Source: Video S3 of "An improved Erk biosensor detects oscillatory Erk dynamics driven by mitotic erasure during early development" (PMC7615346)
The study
The authors built a modified Erk kinase translocation reporter, modErk-KTR, designed to respond less to the cell-cycle kinase Cdk1 than the original Erk-KTR, and test it in cultured cells, zebrafish and Drosophila.

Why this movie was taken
It is part of testing the new reporter in living early zebrafish embryos. The file has no descriptive caption; from the text it should be a transgenic ubiP:modErk-KTR-Clover embryo at blastula stages, probably in animal view like the matching figure, which starts at 3.3 h post fertilization. No treatment is mentioned. One panel, one grey channel: Clover fluorescence of the reporter, expressed ubiquitously. The reporter concentrates in the nucleus when Erk is inactive and moves to the cytoplasm when Erk is active, so the cytoplasm-to-nucleus ratio, not overall brightness, is the readout. There is no separate nuclear marker. The printed clock runs from 0 to 80 min over 41 frames (about 2 min apart if evenly spaced). No scale bar is visible in the first and last frames.

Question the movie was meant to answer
Where and when does the reporter's location in cells change across the early embryo, and does this match the known pattern of Erk activity?

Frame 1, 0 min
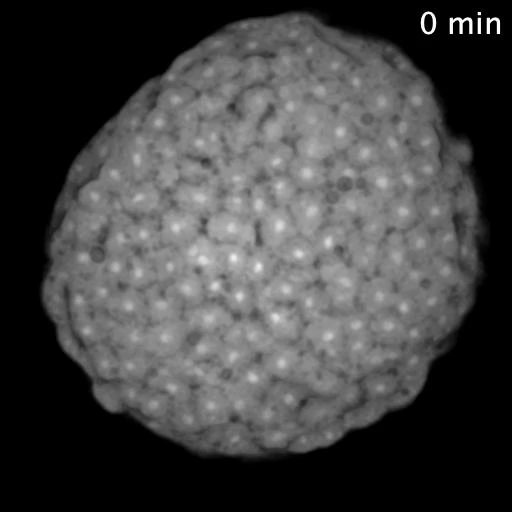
The blastoderm of an early zebrafish embryo is a mound of loosely packed, rapidly dividing blastomeres on the yolk, probably seen here from the animal pole, so that its rim lies nearest the margin, where cells meet the yolk. Every cell carries modErk-KTR-Clover, which shuttles between nucleus and cytoplasm. When Erk phosphorylates it, import weakens and export wins, so its location reports kinase activity within minutes. In other work, Fgf ligands made at the margin, first on the prospective dorsal side, switch on Erk in late blastula cells. The movie asks whether the reporter leaves nuclei there first. Cdk1 is the confounder: the original reporter also responds to it near mitosis, and these cells divide often.

At this moment Erk appears low in most cells. Most blastomeres hold the reporter in one compact bright nucleus within dimmer cytoplasm, toward the rim as well as at the centre, and no sector clearly stands out as active. Scattered cells lack a distinct nucleus. They are probably in mitosis, when the nuclear envelope breaks down and the reporter mixes through the cell, or have nuclei out of focus; isolated Erk activity is also possible. One rounded cell has an elongated bright body, perhaps a nucleus near division, though a single frame cannot settle that.

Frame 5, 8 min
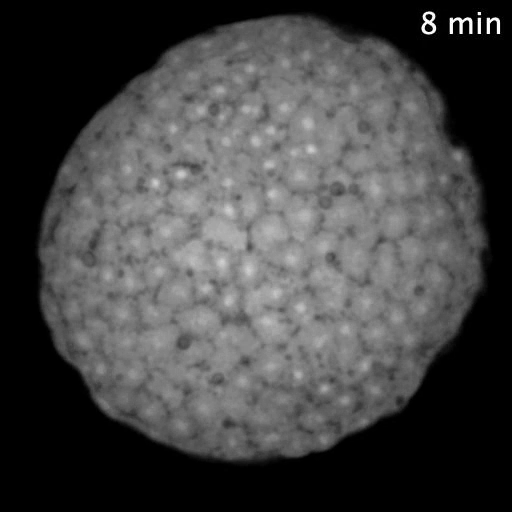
Most blastomeres are slowly losing their nuclear store of modErk-KTR, while a smaller group has just divided. The large round cell beside the central cleft shows the loss: its nucleus is about 1.2 times as bright as the nearby cytoplasm at 2 min and only 1.07 times at 8 min, turning broader and paler as it fades. Envelope breakdown should mix the reporter more abruptly, so this looks like slow export, or dilution, in an intact and swelling nucleus. Rising Cdk1, weak Erk or nuclear growth could each cause it, and the movie does not separate them. The elongated body at 0 min fades without visibly splitting.

Conversely, an area off-centre that began with large cells lacking clear nuclei holds close pairs and clusters of small bright ones by 4 to 8 min, probably daughters re-importing the reporter into rebuilt nuclei. This strengthens the mitotic reading of the earlier gaps.

The fading spans centre and rim, with no field of dark nuclei and no margin-restricted Erk domain yet. Its patchy timing suggests neighbours at slightly different cycle phases.

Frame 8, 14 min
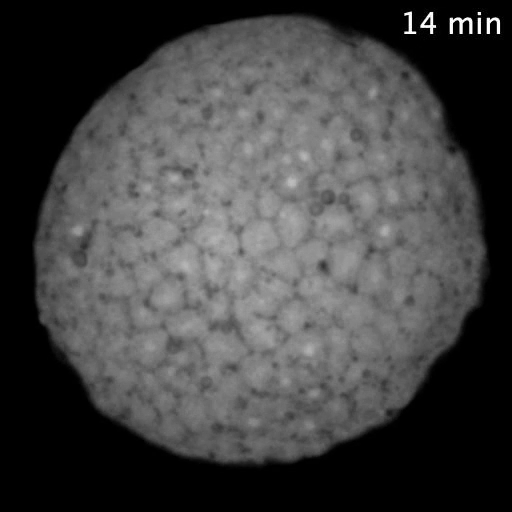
The reporter has left its nuclear store across most of the blastoderm. Bright nuclei still dot nearly every region at 8 min, but by 14 min only scattered ones remain at the centre and near the rim. The loss is gradual in each cell: the round cell beside the cleft sinks from 1.07 to 1.03 times its cytoplasm and has not divided. The off-centre daughters fade too, so nuclei seem to fill after division and then slowly give the reporter up. Residual Cdk1 sensitivity, weak Erk or nuclear growth could drive this, and drift out of focus may add to it.

Two further events begin. At 12 and 14 min a few nuclei flash bright for a single 2-min time point and then vanish into evenly filled cells. Such a jump is too brief for a whole interphase; it may be a burst of import just before mitosis, though focus could mimic it in any one cell.

Along one stretch of the rim, a few cells now have centres slightly darker than their cytoplasm. They may be the first Erk-active cells, but some dark spots could be gaps between cells.

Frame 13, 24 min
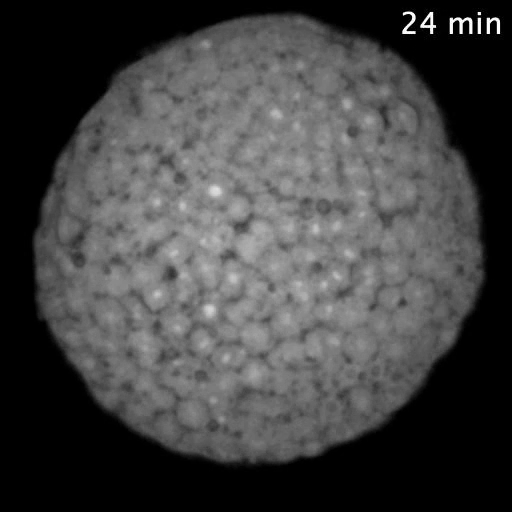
Erk is probably active in some blastomeres along one stretch of the margin, and these cells then reset before dividing. By 16 to 18 min cells there are rings, with nuclei only about 0.8 to 0.9 times as bright as their cytoplasm. Envelope breakdown would even out the signal, not leave nuclei dark. The position fits early Fgf-driven Erk better than Cdk1, which should act in every dividing cell.

The rings do not last. In two I can follow, the nucleus jumps in one step from 0.87 to 1.27 by 20 min and from 0.78 to 1.24 by 22 min, then largely evens out. Similar one-time-point flashes dot the whole blastoderm. The round cell beside the cleft flashes at 16 min, stays evenly filled from 18 to 22 min and is cleaving at 24 min. The flash is therefore probably a last burst of import just before mitosis, when export-driving phosphorylation falls.

Over 22 to 24 min small bright nuclei reappear in many central cells, as expected when daughters rebuild nuclei. Cells toward the rim lag.

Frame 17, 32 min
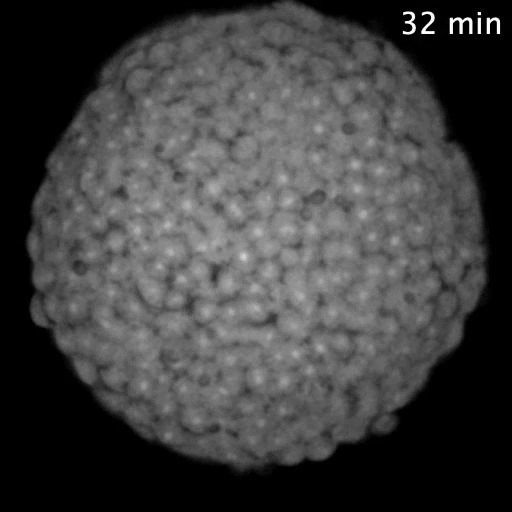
The blastoderm completes a division round and re-enters interphase, with modErk-KTR import spreading from central cells toward the rim. The round cell that was cleaving beside the central cleft is now two cells, each with a bright nucleus by 26 min. A large rim cell that was a ring at 16 to 18 min and flashed at 20 min has split in two by 28 min. Cleavage itself is thus visible, and the bright nuclei belong to daughters.

Bright nuclei roughly double at the centre from 24 to 32 min and rise almost fourfold near the rim. Later cycle phase at the rim is the likely reason. Other work finds coherent division waves in cycles 8 and 9 but more chaotic local patterns by cycles 10 and 11 (PMC13680386), so a single animal-to-margin wave is only a guess.

The marginal stretch that held rings fills among the last, but by 32 min it too has many bright nuclei. Erk output there is therefore low again soon after division, even though it was probably active before. The rounded cells bulging at the rim fit blastomeres in or just after division, with loose adhesion also possible.

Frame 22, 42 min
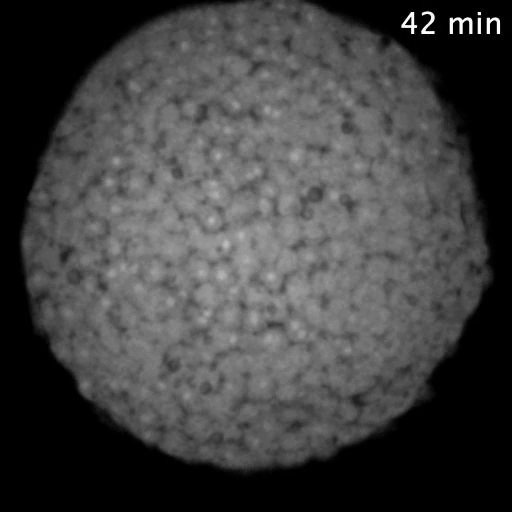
Blastomeres are slowly emptying their nuclei of modErk-KTR again, sector by sector. Bright nuclei stay widespread through 38 min, then fade across much of one side and toward the rim, including the stretch that held rings earlier, while the centre and opposite side keep more of them until 40 to 42 min. Individual nuclei dim over several time points, and the single-time-point flashes that accompanied the last division round are almost absent. The fade therefore looks like another slow interphase loss, about half an hour after the first, and not mass entry into mitosis.

The lopsided order could reflect earlier Erk reactivation in that sector or simply a different cycle phase. Supporting Erk, a few cells there begin to show faintly dark centres by 42 min, with nuclei about 0.9 times their cytoplasm, although no continuous field of dark nuclei exists yet. A slow fade that ends in even filling elsewhere would instead fit residual Cdk1, weak Erk or nuclear growth.

The bulging rim cells have largely blended into a smoother outline, as post-division cells press together and the blastoderm becomes more compact toward sphere stage.

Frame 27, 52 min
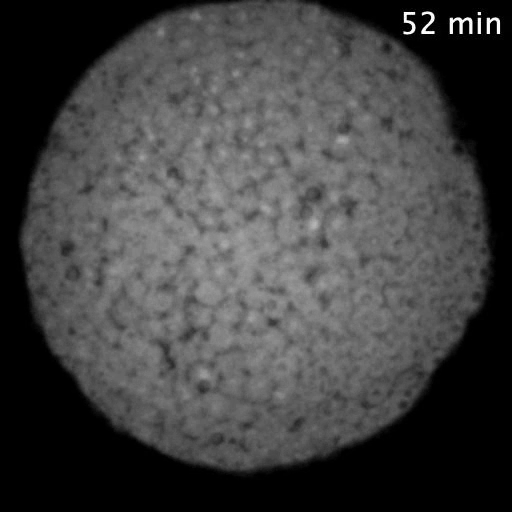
Erk is probably active again along the same stretch of margin where ring cells appeared at 14 to 22 min, and more strongly than before. From about 44 to 46 min, cells there become rings, with fluorescent cytoplasm around a darker centre. By 50 to 52 min such cells extend along that rim and somewhat inward. One cell I can follow deepens from 0.94 of its cytoplasm at 42 min to 0.86 at 52 min. Dark centres imply that modErk-KTR export now exceeds import, whereas envelope breakdown would only even out the signal. Recurrence in one place, after a division in which nuclei refilled, suggests that each cell cycle has to rebuild its Erk response from a persistent local signal. Without a nuclear marker some dark spots could be gaps between cells.

The position suits the early dorsal Fgf–Erk domain known from other work, but the movie does not identify dorsal.

Elsewhere, bright nuclei go on fading slowly through 48 to 50 min and many cells look evenly filled. Isolated flashes lasting one time point return, with four at 52 min, probably the first cells entering the next mitosis.

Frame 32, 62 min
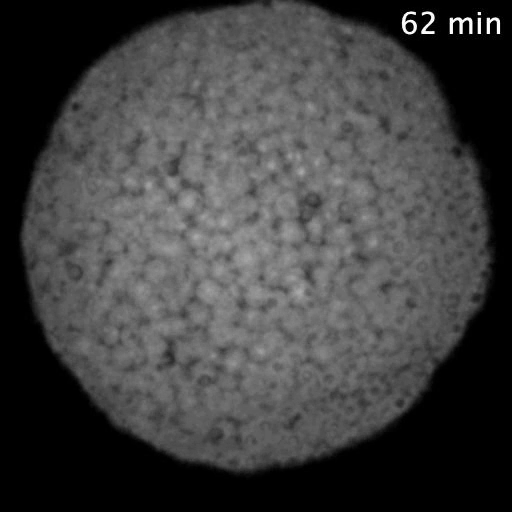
Erk output in the marginal sector persists as a population, while individual cells interrupt it to divide. Dark-centred rings remain crowded along the same side of the rim through 62 min. Yet the ring cell followed to 52 min flashes as an elongated bright nucleus at 54 min and is evenly filled by 56 min; a neighbouring ring brightens at 60 min and is even at 62 min. These sequences repeat the one seen at 20 to 22 min and probably mark loss of Erk-driven export just before mitosis. With neighbours dividing at different times, active and reset cells lie side by side.

Dark centres also become more numerous along the adjoining rim on both sides, but not on the far side, so the domain may be widening. That would fit Fgf spreading from a marginal source; cells coming into focus could mimic it. A few very dark spots at the edge hold their place without flashing and may be enveloping-layer or yolk-syncytial nuclei instead of dividing blastomeres.

Central cells behave differently. From about 54 min small bright nuclei gradually become more common, mixed with brief flashes, suggesting low Erk and staggered divisions instead of the collective recovery at 24 to 32 min.

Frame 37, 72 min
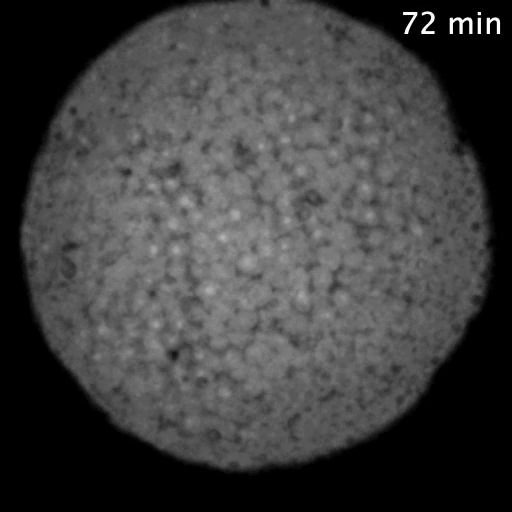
Central blastomeres are re-importing modErk-KTR while the marginal sector is not, so the embryo is separating into a probable Erk-low centre and an Erk-active stretch of margin. Bright nuclei are most numerous near the centre at 64 to 66 min and remain scattered there through 72 min, extending toward the side opposite the sector. Some persist across successive time points; others flash once, as cells still entering mitosis would. This staggered return fits the loss of cell-cycle synchrony known in zebrafish embryos by this stage (PMC13680386), and shows that import still works in these cells.

In the sector, almost no bright nuclei return, unlike at 32 min, although cells there were still dividing around 54 to 60 min. Daughters may regain Erk activity before import can fill their nuclei. Dark centres persist along the rim, but the rings look less crisp by 72 min: cells are smaller, some may be evenly filled around mitosis, and some dark spots could be gaps. A few crisp rings stay dark throughout without flashing and may be slower-cycling enveloping-layer cells.

Bright nuclei inward of the sector argue against Erk having spread across the centre. Much of the remaining rim looks evenly filled and cannot be scored.

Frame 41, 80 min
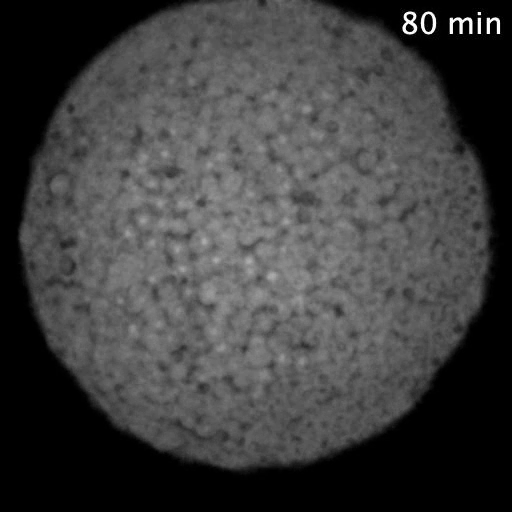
Central cells, and those on the side away from the active sector, still import modErk-KTR, while the marginal sector stays depleted. The embryo therefore ends with a probable Erk-low region beside an Erk-active one. Small bright nuclei persist there through 80 min, though individual ones come and go, as expected from poorly synchronised cycles.

The boundary seems to have moved. At 72 min bright nuclei lay just inward of the sector; most fade by 76 to 80 min, leaving evenly filled cells and a few faint rings. This weakens my 72 min argument that Erk had not spread inward. Fgf reaching farther from the margin could explain it, but so could the slow loss that ended earlier interphases, local mitoses or cells shifting in focus, and the interval is too short to tell.

Overall, the broad reporter losses were slow and came before division, and were undone in the daughters. The marginal sector differed by going further, to dark nuclei: first at 14 to 22 min, erased around division, then from 44 min to the end across the population. That matches the early dorsal Erk pattern known from other work, although dorsal is not identified here.

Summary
The early zebrafish blastoderm shows two kinds of modErk-KTR response: a cycle of nuclear filling and emptying that follows division everywhere, and a further step to dark nuclei in one marginal sector, probably driven by Erk.

At 0 min nuclei were bright in most cells. They faded slowly within intact cells, and by 14 min most cells were evenly filled. Single nuclei then flashed bright for about 2 min; one such cell flashed at 16 min, was cleaving at 24 min and had two bright-nucleated daughters at 26 min. Bright nuclei returned centrally at 22 to 26 min and toward the rim by 28 to 32 min, then faded again from 38 to 50 min.

In one stretch of margin, cells became dark-centred rings at 14 to 22 min. Two that I followed refilled their nuclei abruptly at 20 and 22 min; the larger of them had divided by 28 min. By 32 min the sector again held bright nuclei. Rings returned there from 44 min, more widely, and some cells again flashed at 54 to 60 min. The sector still lacked bright nuclei at 80 min, while central nuclei returned piecemeal from about 54 to 66 min. Erk was therefore probably active in the sector, interrupted cell by cell around division, and low in much of the centre.

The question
The movie answers the question partly. The reporter's location changes across the whole blastoderm with the cell cycle, with loss at 2 to 14 min and recovery at 22 to 32 min. A regional change, to nuclei darker than cytoplasm, appears along one stretch of margin at 14 to 22 min, disappears through division, and returns from 44 min; bright central nuclei contrast with it at 64 to 80 min. Its position matches the early dorsal marginal Erk activity known from other work, and its recurrence in one place argues against a general cell-cycle effect. Dorsal is not identified, though, and much of the rim cannot be scored. Some fixed dark spots at the edge may be enveloping-layer or yolk-syncytial nuclei. Without a nuclear marker, Erk inhibition or the original reporter alongside, the movie cannot prove Erk causes the dark nuclei or show reduced Cdk1 sensitivity.

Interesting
1. Erk-active cells seem to lose their Erk output just before mitosis: rings switch to bright nuclei within one 2-min step at 20, 22 and 54 min, then become evenly filled. Erk signalling would then be erased and rebuilt every cycle, making neighbours differ when they divide out of step. I am fairly confident of the sequence in the few cells traced, less that Erk itself falls. A nuclear marker with modErk-KTR, and P-Erk staining of prophase cells, would test it.

2. Reactivation may become faster. After the first division the sector passed through a bright-nucleus phase at 32 min; after divisions at 54 to 60 min almost no bright nuclei returned. A stronger Fgf signal could keep nuclei from filling. Confidence is low, because cells are smaller and harder to score later. Lineage tracking with brief Mek or Fgf-receptor inhibition would separate stronger signalling from poorer visibility.

3. Nuclei also empty slowly where no rings form, in both interphases. Residual Cdk1 sensitivity, weak Erk or nuclear growth could explain it. Confidence in the pattern is good, in the cause low. Cdk1 and Mek inhibitors applied separately, with measured nuclear volume, would decide.

4. Division loses synchrony: central recovery is collective at 22 to 32 min but piecemeal after 54 min, as expected around the midblastula transition. The outline is also lumpy at 0 and 32 min, smooth near 16 to 20 min and smooth from 48 min on, so adhesion or tension may vary with division before compaction hides it. Confidence is low for this last point. Membrane and histone imaging would test both.

